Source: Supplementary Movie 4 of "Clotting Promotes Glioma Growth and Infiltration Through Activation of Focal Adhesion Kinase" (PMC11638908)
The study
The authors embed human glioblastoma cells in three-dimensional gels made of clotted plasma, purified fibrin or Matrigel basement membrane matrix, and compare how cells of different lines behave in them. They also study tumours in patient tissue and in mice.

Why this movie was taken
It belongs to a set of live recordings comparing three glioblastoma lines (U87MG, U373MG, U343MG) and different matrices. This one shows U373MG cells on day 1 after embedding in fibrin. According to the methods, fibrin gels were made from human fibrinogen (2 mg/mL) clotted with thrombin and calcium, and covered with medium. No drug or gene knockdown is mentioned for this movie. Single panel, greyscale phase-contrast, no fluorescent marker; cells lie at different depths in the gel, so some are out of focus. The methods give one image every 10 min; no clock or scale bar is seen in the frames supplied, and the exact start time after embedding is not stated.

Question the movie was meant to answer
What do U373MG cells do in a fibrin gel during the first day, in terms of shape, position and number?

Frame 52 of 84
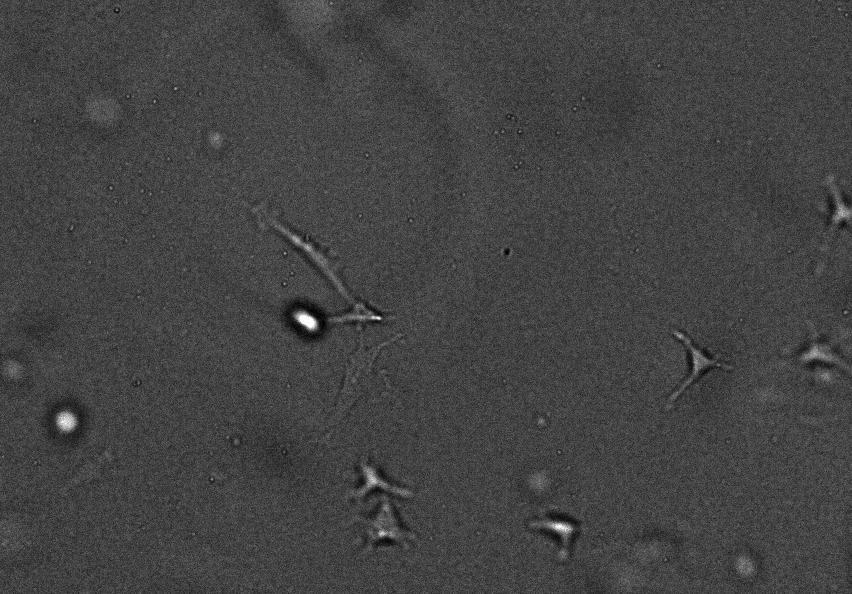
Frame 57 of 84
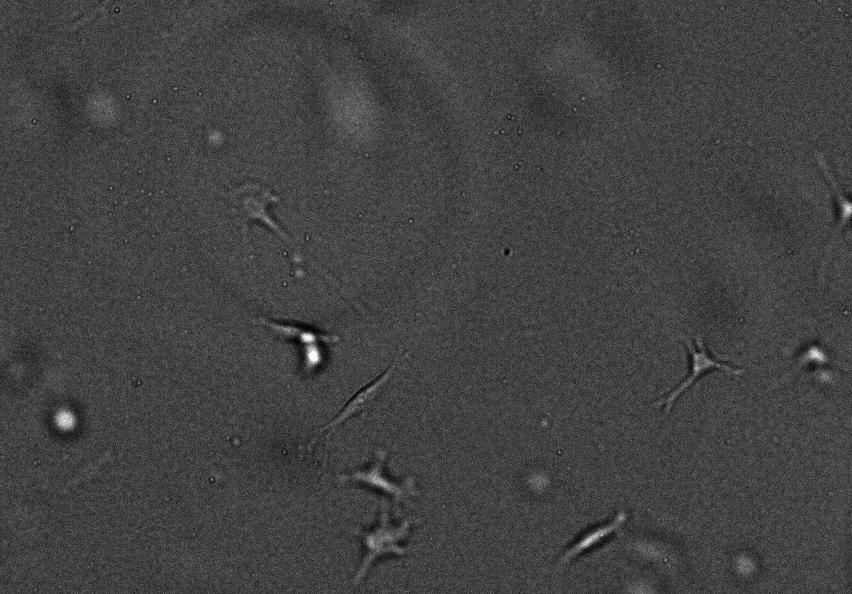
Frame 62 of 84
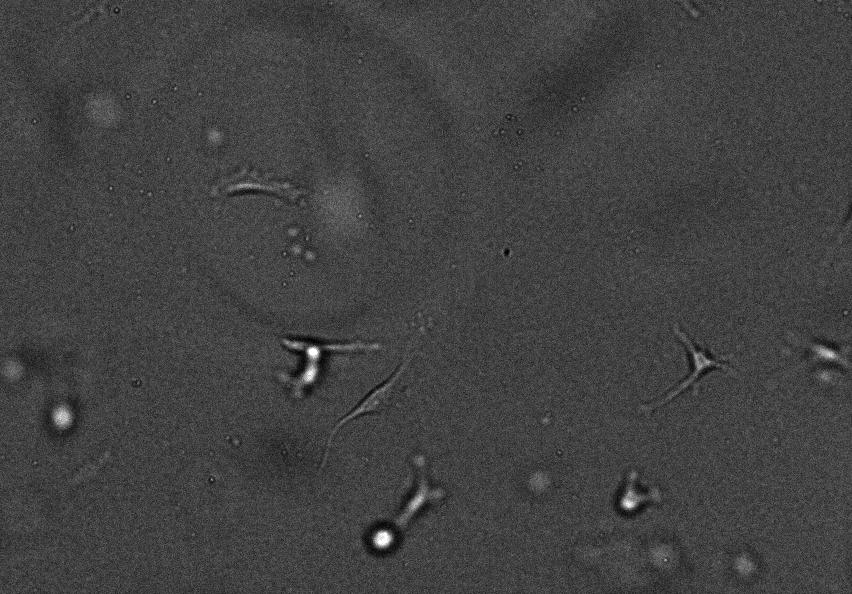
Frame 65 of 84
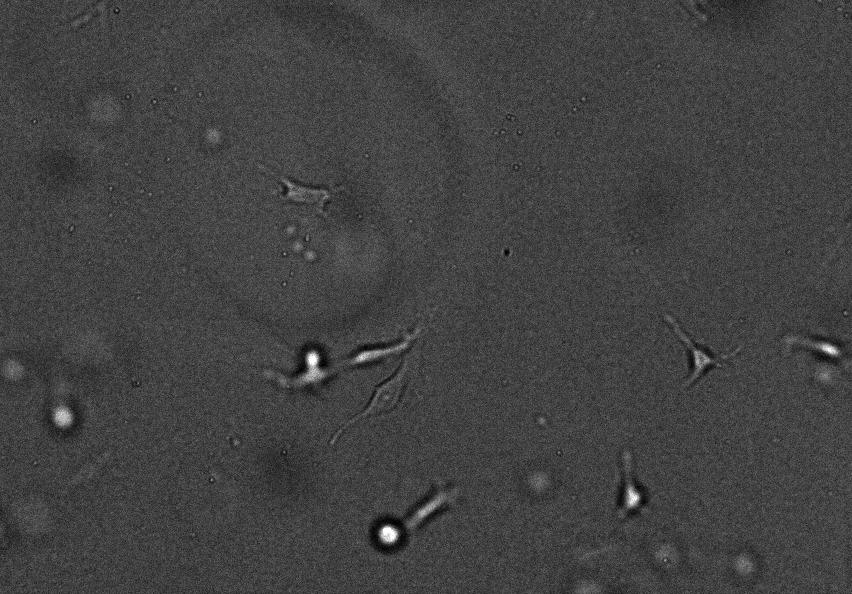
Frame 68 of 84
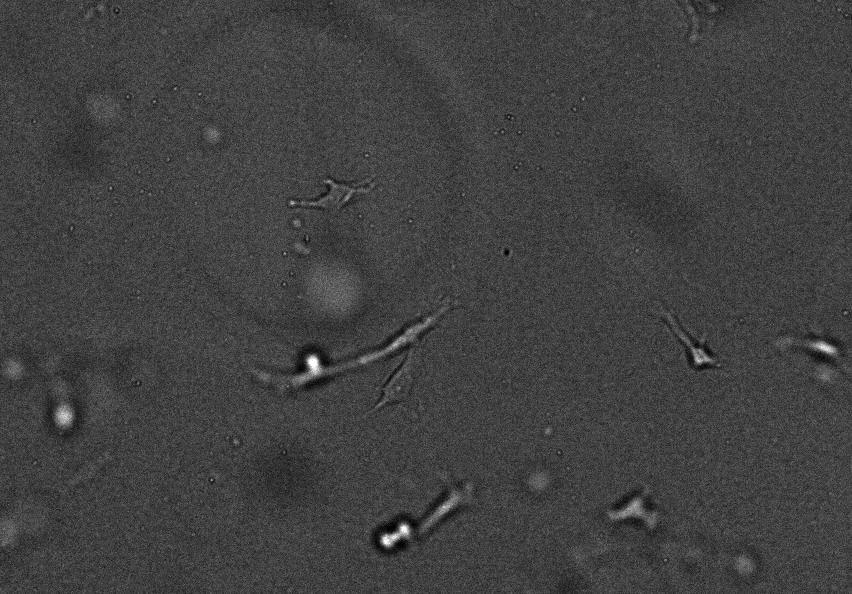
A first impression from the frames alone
A second loose body crosses the circular zone in the same direction as the doublet and parks near the same margin. Seen: a large, strongly defocused bright body enters the zone at about frames 52-55. It advances nearly steadily across it until about frame 67, then hovers just inside the opposite margin to the end. The doublet made a net move the same way (frames 24-52) and stopped close to there. The notes do not mention this second body. Inference: repeated one-way transport followed by arrest is not random wandering. It suggests a fluid-filled cavity with a sloping floor or slow flow, and a wall that catches suspended cells. If so, a local hole in fibrin could collect loose tumour cells at its rim, where they can attach again. Stage tilt or thermal convection in a bubble or pocket could do the same.

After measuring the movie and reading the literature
Blurred cell crosses faint circle, stops near rim
In one movie, one out-of-focus body crosses a faint, slowly growing circle in a fibrin gel and stays near its far side; its trailing streaks and changing shape lean towards a crawling tumour cell, but nothing tested here separates that from passive drift.

What would decide this, depth, labelled fibrin, tilt or beads, is absent, so the cause is inferred from one body in one movie.

The movie shows U373MG glioblastoma cells in fibrin. In the upper left a faint circle widens, from a fitted radius of about 96 px at frame 20 to about 175 px at the end (upper-right sector, 117 to 162 px). The first reader saw a second loose body cross it in the direction of an earlier cell doublet and park at the same margin, and inferred one-way transport in a pocket with a catching wall.

The crossing is real. A large blurred body enters at the top at frames 51-54 and travels 213 px down the image by frame 70, fairly straight (0.82), at a median 16.6 px per frame. Drift is at most 0.5 px per frame. It then stays in the lower part of the circle.

Two parts of the description fail. First, the body is not shown to be loose. Dark streaks run back from it to the upper rim and fade by about frames 66-68. Near the lower rim it becomes a crescent, shifts sideways, then gathers 59-61 px inside the rim. Secondly, the doublet did not stop at the rim: it tumbled to it by frame 54, passed beyond it and put out processes. Neither of the two tracked bodies was therefore held at the rim itself.

Direction is weak evidence. Both in-zone bodies moved down the image, but another blurred body (frames 31-41) moved round the outside of the circle to the right, and others moved variously. Their depth is unknown.

Several measurements go against my reading of a crawling cell. Its step (16.6 px) is nearer to that of the tumbling doublet (14.6) than to two blurred bodies outside (about 12). Its fitted aspect ratio is modest, 1.04 at frame 66. The streaks were measured for this body alone and could be defocus fringes. I therefore hold it at about 55%, with passive drift in a pocket at 25%.

A pocket is still possible: the circle grows, the doublet tumbles, and small particles come to rest inside it, though well short of the rim. Local lysis would fit the effect of tranexamic acid in the source paper and fibroblasts sedimenting through dissolved fibrin (PMC9355319).

No such circle was seen by eye in the sampled frames of five other movies; the automatic test was uninformative, and none is U373MG. The passages and figures read in the source paper do not mention the event. Verdict: true crossing; transport-and-trap not supported.

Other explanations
(a) Passive transport of a loose body in an enlarging liquid or lysed pocket, by gravity on a slope or slow flow, about 25%. For: 2 of 2 tracked in-zone bodies have a net downward-image path (+213 and +178 px in y); the doublet tumbles (straightness 0.38); step sizes are similar; small bright particles are seen singly at f47 (311,126) and f48 (296,210), and a small cluster rests around (300,225-273) from f55. Against: trailing streaks, crescent shape, move away from the rim; the doublet passes the rim; the particle cluster lies roughly 65-120 px short of the lower rim. Particle identity between frames is not proved.
(b) Thermal convection or flow in a gas bubble, or fluid movement above the gel, about 5%. The weak rim contrast does not look like an air bubble (inference); no z data.
(c) A cell crawling on the wall or ceiling of a pocket, active but guided by it, about 13%. Cannot be separated from the best reading here.
(d) Drift, focus jump or splice, under 2%: drift at most 0.5 px per frame, no jump in frame differences over f51-84.
Coincidence: two bodies sharing a rough direction, picked after viewing, is weak evidence for any common force.

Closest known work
Nearest opened: PMC9355319 (passages read): MRC-5 fibroblasts degrade fibrin gels within two days and sediment onto the insert membrane. Same: embedded cells drop when fibrin is lost. Differs: fibroblasts, whole gel, fixed time points; the passages read show no local circle or rim collection.
PMC11638908 (source, opened): U373MG motility in fibrin and dependence on plasmin; no cavity or transport.
Titles and openings only: PMC5501595 (spatial fronts of clotting and fibrinolysis, no tumour cells); PMC9189654 (endothelial cells move to edges of soft microwells).
Six searches gave no glioma report of loose cells collecting at the rim of a fibrin hole. Left as new: only this single, unreplicated event in one field, with its cause untested.

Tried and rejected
Drift, focus jump or splice: rejected. Automatic ring search across movies: did not discriminate, main 0.63-0.91, others 0.52-1.23. Tracking of the outside body at f36-48 and of a lower in-focus cell lost or switched target, so the outside path is by eye and no in-focus control speed exists. Half-maximum aspect ratio (1.04-1.51) does not by itself prove elongation. Trails behind other defocused bodies were not measured, so the streak test has no comparison object other than the same rows before and after passage. Small-particle detection gave 42 isolated spots inside and 133 outside over f20-84, repeated detections and cell fragments included, so counts were not compared.

